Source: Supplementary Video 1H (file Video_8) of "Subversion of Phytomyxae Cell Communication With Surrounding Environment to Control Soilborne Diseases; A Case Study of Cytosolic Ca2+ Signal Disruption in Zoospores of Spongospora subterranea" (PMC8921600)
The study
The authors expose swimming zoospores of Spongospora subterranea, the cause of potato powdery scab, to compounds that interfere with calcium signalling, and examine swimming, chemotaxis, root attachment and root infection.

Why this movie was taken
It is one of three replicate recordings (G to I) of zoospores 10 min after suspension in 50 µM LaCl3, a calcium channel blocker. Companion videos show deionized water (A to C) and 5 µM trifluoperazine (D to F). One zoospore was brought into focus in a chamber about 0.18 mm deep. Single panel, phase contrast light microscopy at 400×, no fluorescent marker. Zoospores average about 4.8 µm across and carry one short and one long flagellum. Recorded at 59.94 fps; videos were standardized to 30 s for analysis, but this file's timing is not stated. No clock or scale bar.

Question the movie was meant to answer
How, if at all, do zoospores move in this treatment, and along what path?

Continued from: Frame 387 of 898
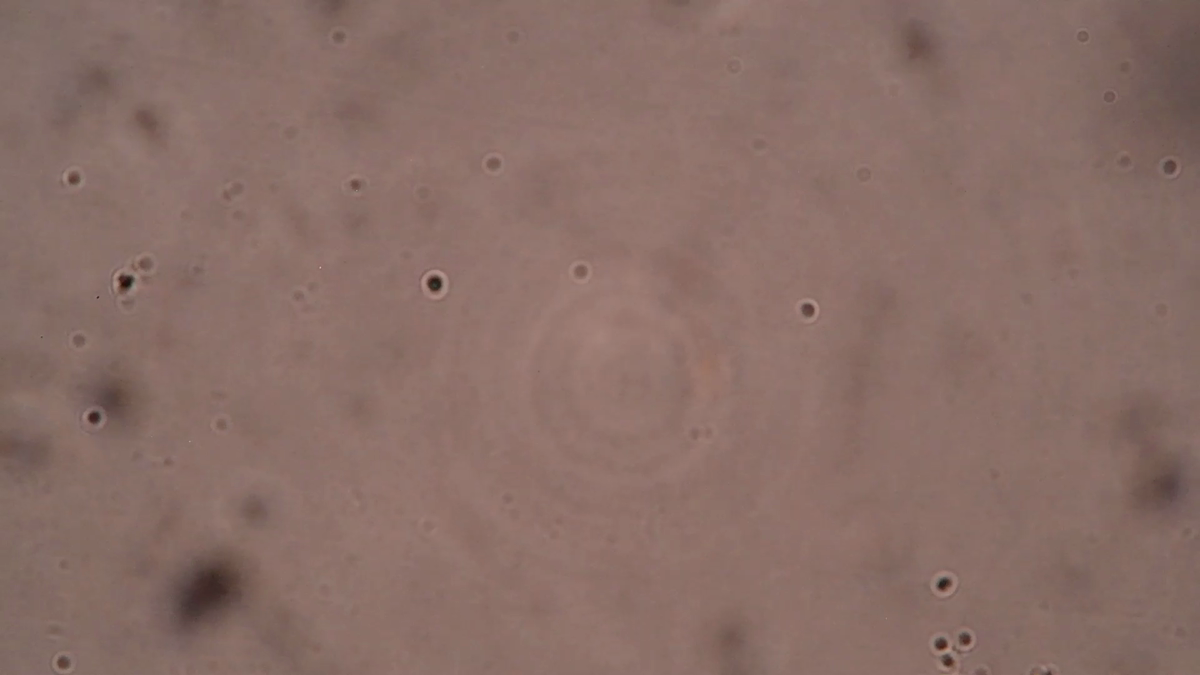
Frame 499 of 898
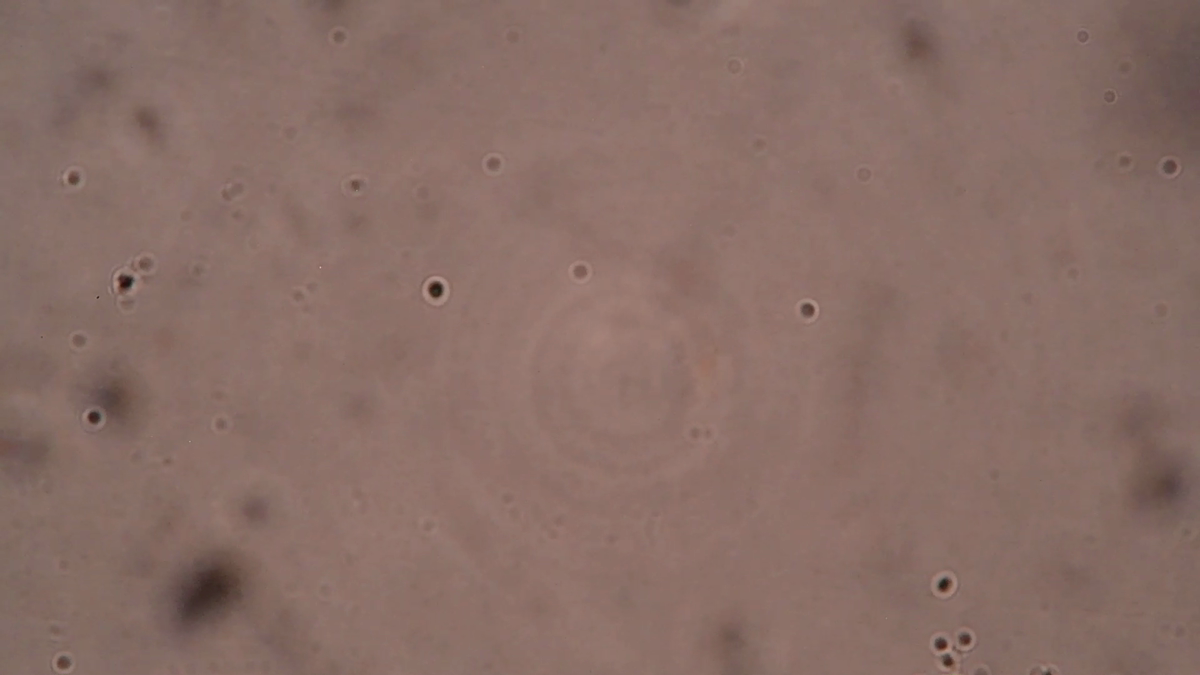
The focal zoospore kicks again and then slides back, so its stop-and-kick pattern continues. After finishing the previous return it rests briefly, then moves about 2 µm across the line to the nearest cluster within roughly 0.2 to 0.5 s, depending on playback rate. It reverses at once and comes back along almost the same line, fast at first and ever more slowly, over about 1 to 2 s. Neighbouring bodies stay fixed.

The kick is several times the expected Brownian step, so a short flagellar stroke or beat train is its likeliest cause. It points the same way as the kick before it, and the dense body's bright centre is strongest around it, which suggests that the cell tilts as it moves.

The return passes the pre-kick position by about 1.5 µm before ending. A quick stroke followed by a slowing return is what a loosely held cell would show as its attachment relaxes, though a reversed or fading beat could do the same. Thrust that starts but is not sustained fits lanthanum-disturbed calcium control, while adhesion or a spent or encysting cell would look similar. The cell remains round and intact.

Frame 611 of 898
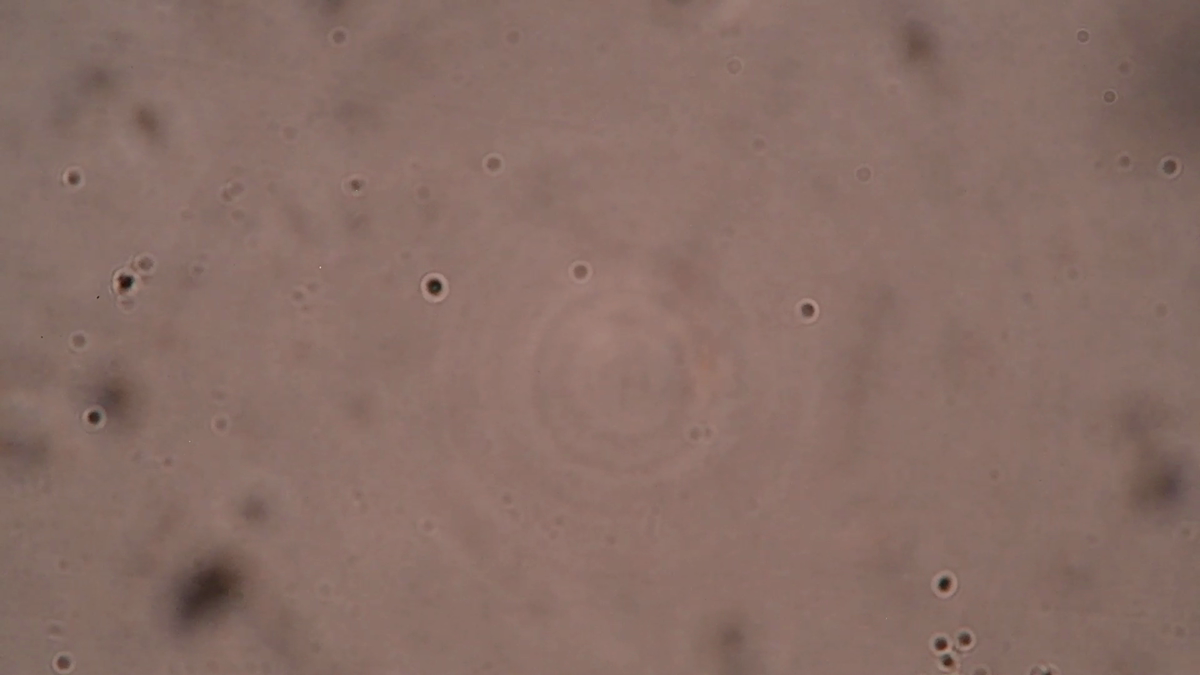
The focal zoospore kicks once more, so it is not in a quiet phase. For the first half or so of about 1.9 to 3.7 s, depending on playback rate, it mostly makes small steps that diffusion could largely explain, ending in one short twitch of under 1 µm that soon reverses. It then jumps about 1.5 to 2 µm across the line to the nearest cluster within roughly 0.2 to 0.4 s, and over the rest of the interval slides most of the way back, ending only about 1 µm from its start. Neighbouring bodies stay fixed.

The jump is several times the expected Brownian step and repeats the direction of the last two kicks, so a flagellar stroke is the likeliest cause. A preferred direction with a slower return along the same line suits a cell loosely held at one point better than a free cell swimming at random, but does not prove a tether.

The fixed neighbours show hardly any jitter, so they are probably stuck to the glass, whereas the focal cell is not firmly cemented down. The bright centre returning to its dense body around the jump suggests a tilt or depth change. Brief, unsustained thrust fits lanthanum-disturbed control, but adhesion, exhaustion or early encystment remain possible.

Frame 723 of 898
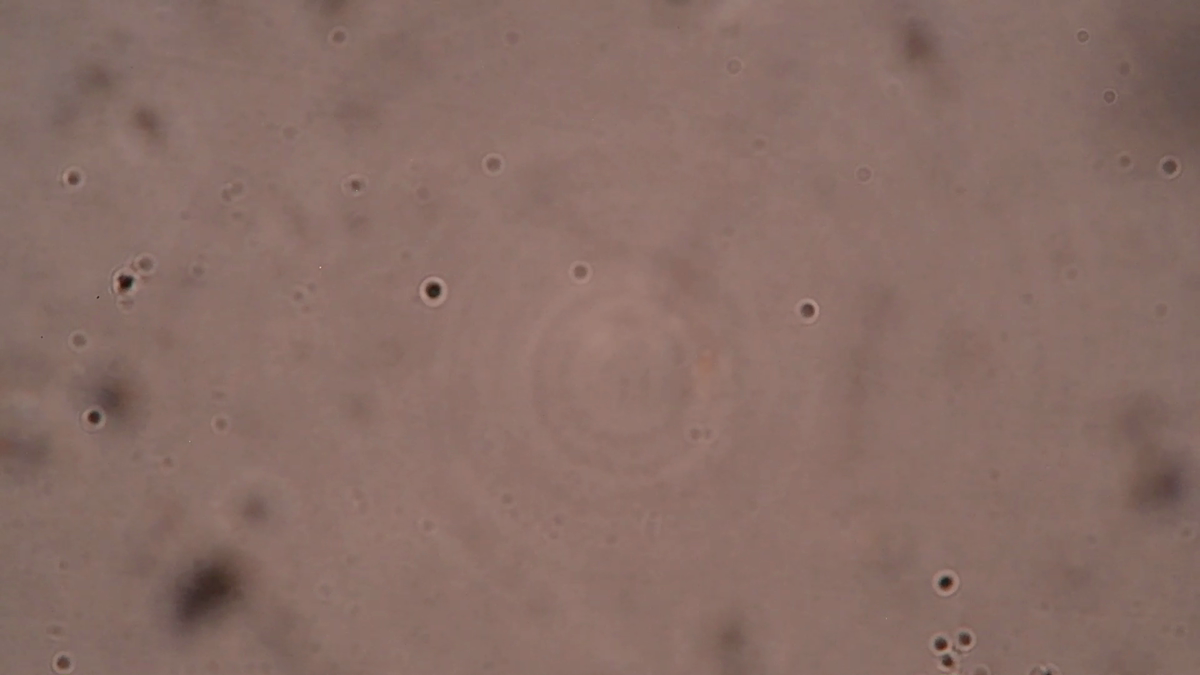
The focal zoospore finishes sliding back from its last kick and then falls quiet. In the first 40% or so of about 1.9 to 3.7 s, depending on playback rate, it continues across the line to the nearest cluster in the direction of the return, about 1 µm, slowing as it goes. It then holds almost still. Diffusion alone could carry a free 5 µm cell that far, but the steady direction and deceleration make the tail of a relaxation or a fading beat more likely.

During the quiet part the cell shows only small jitter, so no flagellar stroke is needed there. No kick has come for the whole interval, some 2.5 to 5 s since the last one began. That is within the range of pauses already seen, so it cannot show a tiring or encysting cell or deepening lanthanum inhibition.

The dense body has lost its bright centre again, probably through a slight tilt or depth change, so the cell is apparently not held rigidly. It shows no lysis or visible wall, and most neighbouring bodies remain fixed.

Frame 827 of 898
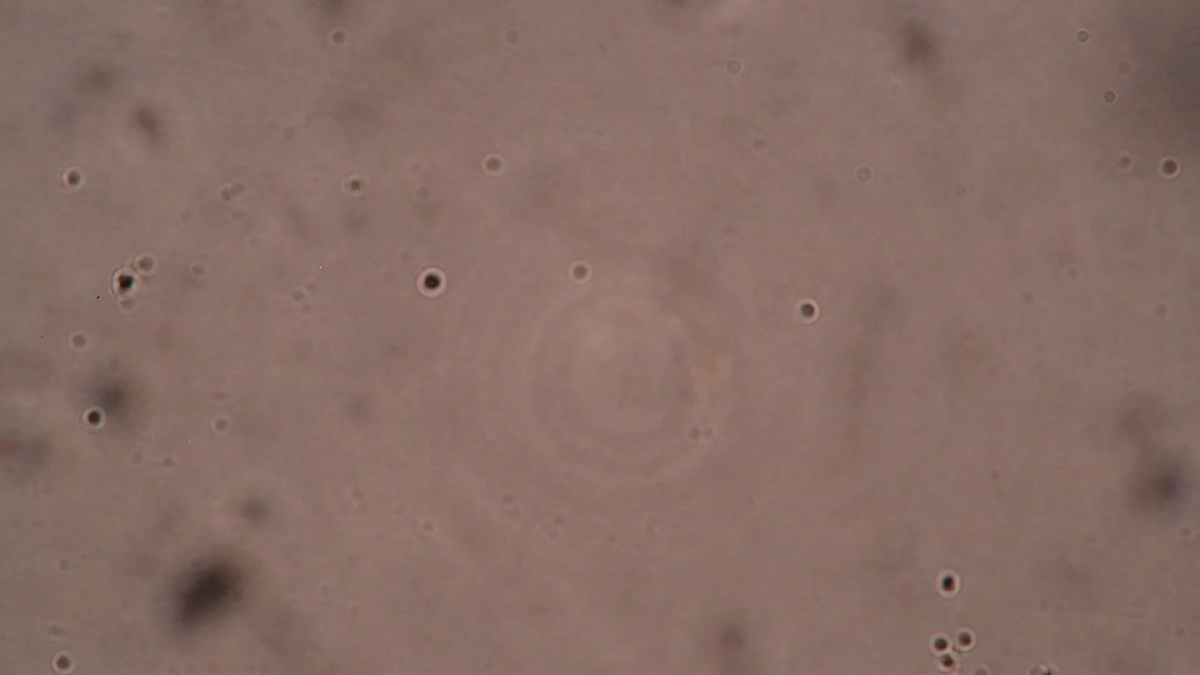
The focal zoospore is probably propelling itself again, weakly, after its quiet spell. Over roughly the first half of this 1.7 to 3.5 s interval, depending on playback rate, it only edges forward and partly back, as diffusion could explain. It then creeps about 2 µm in one direction across the line to the nearest cluster, fastest late in that movement, and stops just before the end.

At only 1 to 4 µm/s, this is slower than the earlier kicks, but it is about two to four times the expected Brownian displacement. It also follows the same line and direction as the last three kicks. Most neighbours stay fixed and one loose body shifts only slightly, in another direction, so shared flow is unlikely. A feeble or poorly directed flagellar beat fits best, though a chance diffusive run remains possible.

The cell has only just reached its far point, so whether it will slide back, as it did after those kicks, is not yet shown. Suppressed but not abolished propulsion fits lanthanum, while adhesion, exhaustion or early encystment still fits too.

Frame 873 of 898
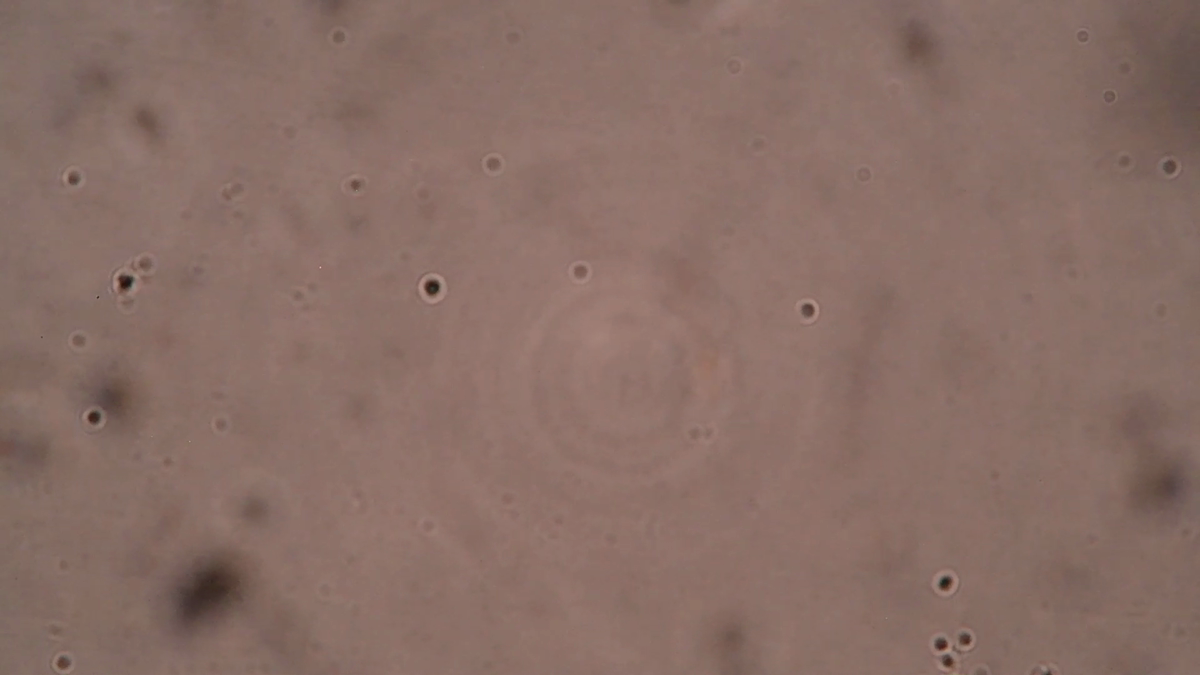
The focal zoospore now slides back, reversing the creep it has just made. Over 0.8 to 1.5 s, depending on playback rate, it is almost still at first. It then moves about 1.5 to 2 µm back along the same line, across the direction of the nearest cluster, fastest early in that slide and slowing toward the end. By then it has regained more than half of the distance it had crept.

An average of about 1 to 2 µm/s is far below sustained swimming, yet the step is roughly two to four times what diffusion should give a 5 µm cell. Most neighbours stay fixed. One loose body near the distant group moves under 1 µm, earlier and in a different direction, which argues against shared flow.

The reversal rules out one steady local drift across both intervals. A slow outward push followed by a decelerating return resembles the earlier kick-and-return cycles and fits a loosely held cell relaxing when a weak beat stops, although a reversed beat could look the same. Weak thrust under lanthanum fits; so does a tiring or early encysting cell, which stays round and intact.

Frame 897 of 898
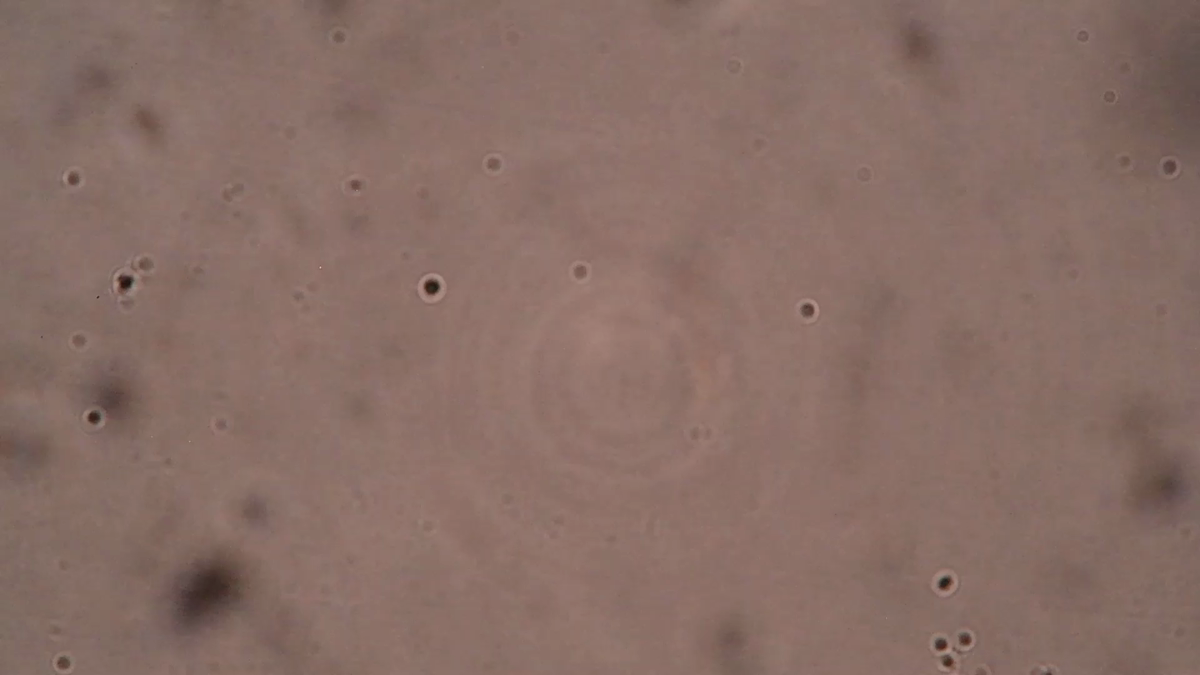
The focal zoospore ends the movie close to rest. Over about 0.4 to 0.8 s, depending on playback rate, its return slide runs on for another 0.4 µm and stops, and the cell then edges back, for a net shift of only about 0.2 µm. A freely diffusing 5 µm cell could do as much, and neighbouring bodies hold their places. Any flagellar beat is now absent or too weak to produce net thrust.

Across the recording, this cell stays local. It repeats brief kicks of about 2 to 3 µm, most of them followed by a slower return, with pauses between, and never makes a sustained run. Its later movements lie nearly on one line, which suits a cell swinging about a loose attachment better than free diffusion. The kicks show that its motor was probably not fully silenced, while the returns mean that its strokes gain almost nothing.

Blocked calcium entry under lanthanum could leave beating poorly sustained, but so could adhesion, exhaustion or early encystment. The cell remains round and intact, so lysis does not explain its confinement; separating the other causes needs resolved flagella and many treated and untreated cells.

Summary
A *Spongospora* zoospore normally swims by flagellar beating, spending limited stored energy to reach a root. In *Chlamydomonas*, a flagellar calcium channel switches the beat waveform (PMC11621555); the probable lanthanum treatment tests whether similar control matters here. The movie lasts about 15 s at the recorded rate, or 30 s if standardized for analysis (doubled times in brackets).

The focal zoospore never makes a sustained run; it repeats a brief kick and, usually, a slower return. It slides out within the first 0.3 s (0.6 s), comes back past its first position by about 1 s (2 s), and pauses. Kicks of about 1.5 to 3 µm then begin near 3.1, 4.2, 5.8, 7.1 and 9.5 s (6.2, 8.4, 11.6, 14 and 19 s). Most exceed expected diffusion severalfold while neighbours hold still, so the motor probably still works intermittently. After a quiet spell, a slower creep from 13 to 13.7 s (26 to 27 s) is largely undone by 14.8 s (30 s). The cell finishes only about 3 to 4 µm from its start, still round and intact.

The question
Largely answered for this cell. It moves, but goes nowhere: it stays within roughly one cell diameter, oscillating without a helix, wide circle or straight run. Frames 1, 133, 275, 611 and 897 show this confinement. Its total displacement alone could be diffusion over 15 to 30 s; the evidence for propulsion is the fast kicks in frames 5–17, 187–205, 251–257, 349–371, 423–437 and 565–579. From about the middle of the movie, its path lies mostly along one line across the direction of the nearest cluster. The late creep is weaker evidence.

Two companion movies that file order assigns to water show zoospores swimming in repeated wide loops; in one, each loop is about 25 µm across and takes about 44 frames. In a companion that file order assigns to LaCl3, the focal cell circles a nearly fixed point on a ring about 2 to 3 µm across. This agrees with lost forward travel but retained beating.

The movie does not by itself show that lanthanum caused this. Treatments are inferred from file order, one cell was followed per movie and flagella are unresolved here. Adhesion, exhaustion or early encystment remain possible.

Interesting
1. The zoospore kicks quickly and usually returns more slowly, often decelerating. It may be held by a flagellum or a sticky patch and relax when a beat stops, or calcium entry may be needed to sustain beating. I am confident of the pattern, but not its cause. No swimmer is seen crossing the focal plane to nudge it. High-speed imaging of flagella with calcium reporting, lanthanum washout and non-stick glass would test this.

2. Fast kicks occur through the first two thirds, with only a slow creep later. The cell may be tiring, encysting or becoming more inhibited. Confidence is low because there are only about six kicks. Longer recordings of many cells, with cyst-wall staining and ATP measurements, would separate these.

3. Most neighbouring bodies stay fixed while the focal cell shifts and its dense body's bright centre comes and goes, returning around several kicks. Neighbours may be attached cysts, with the focal cell loosely held and tilting as it swings. Confidence is high for the mobility difference, low for cell identity or tilting. Gentle flow, wall staining and focal stacks would test it.

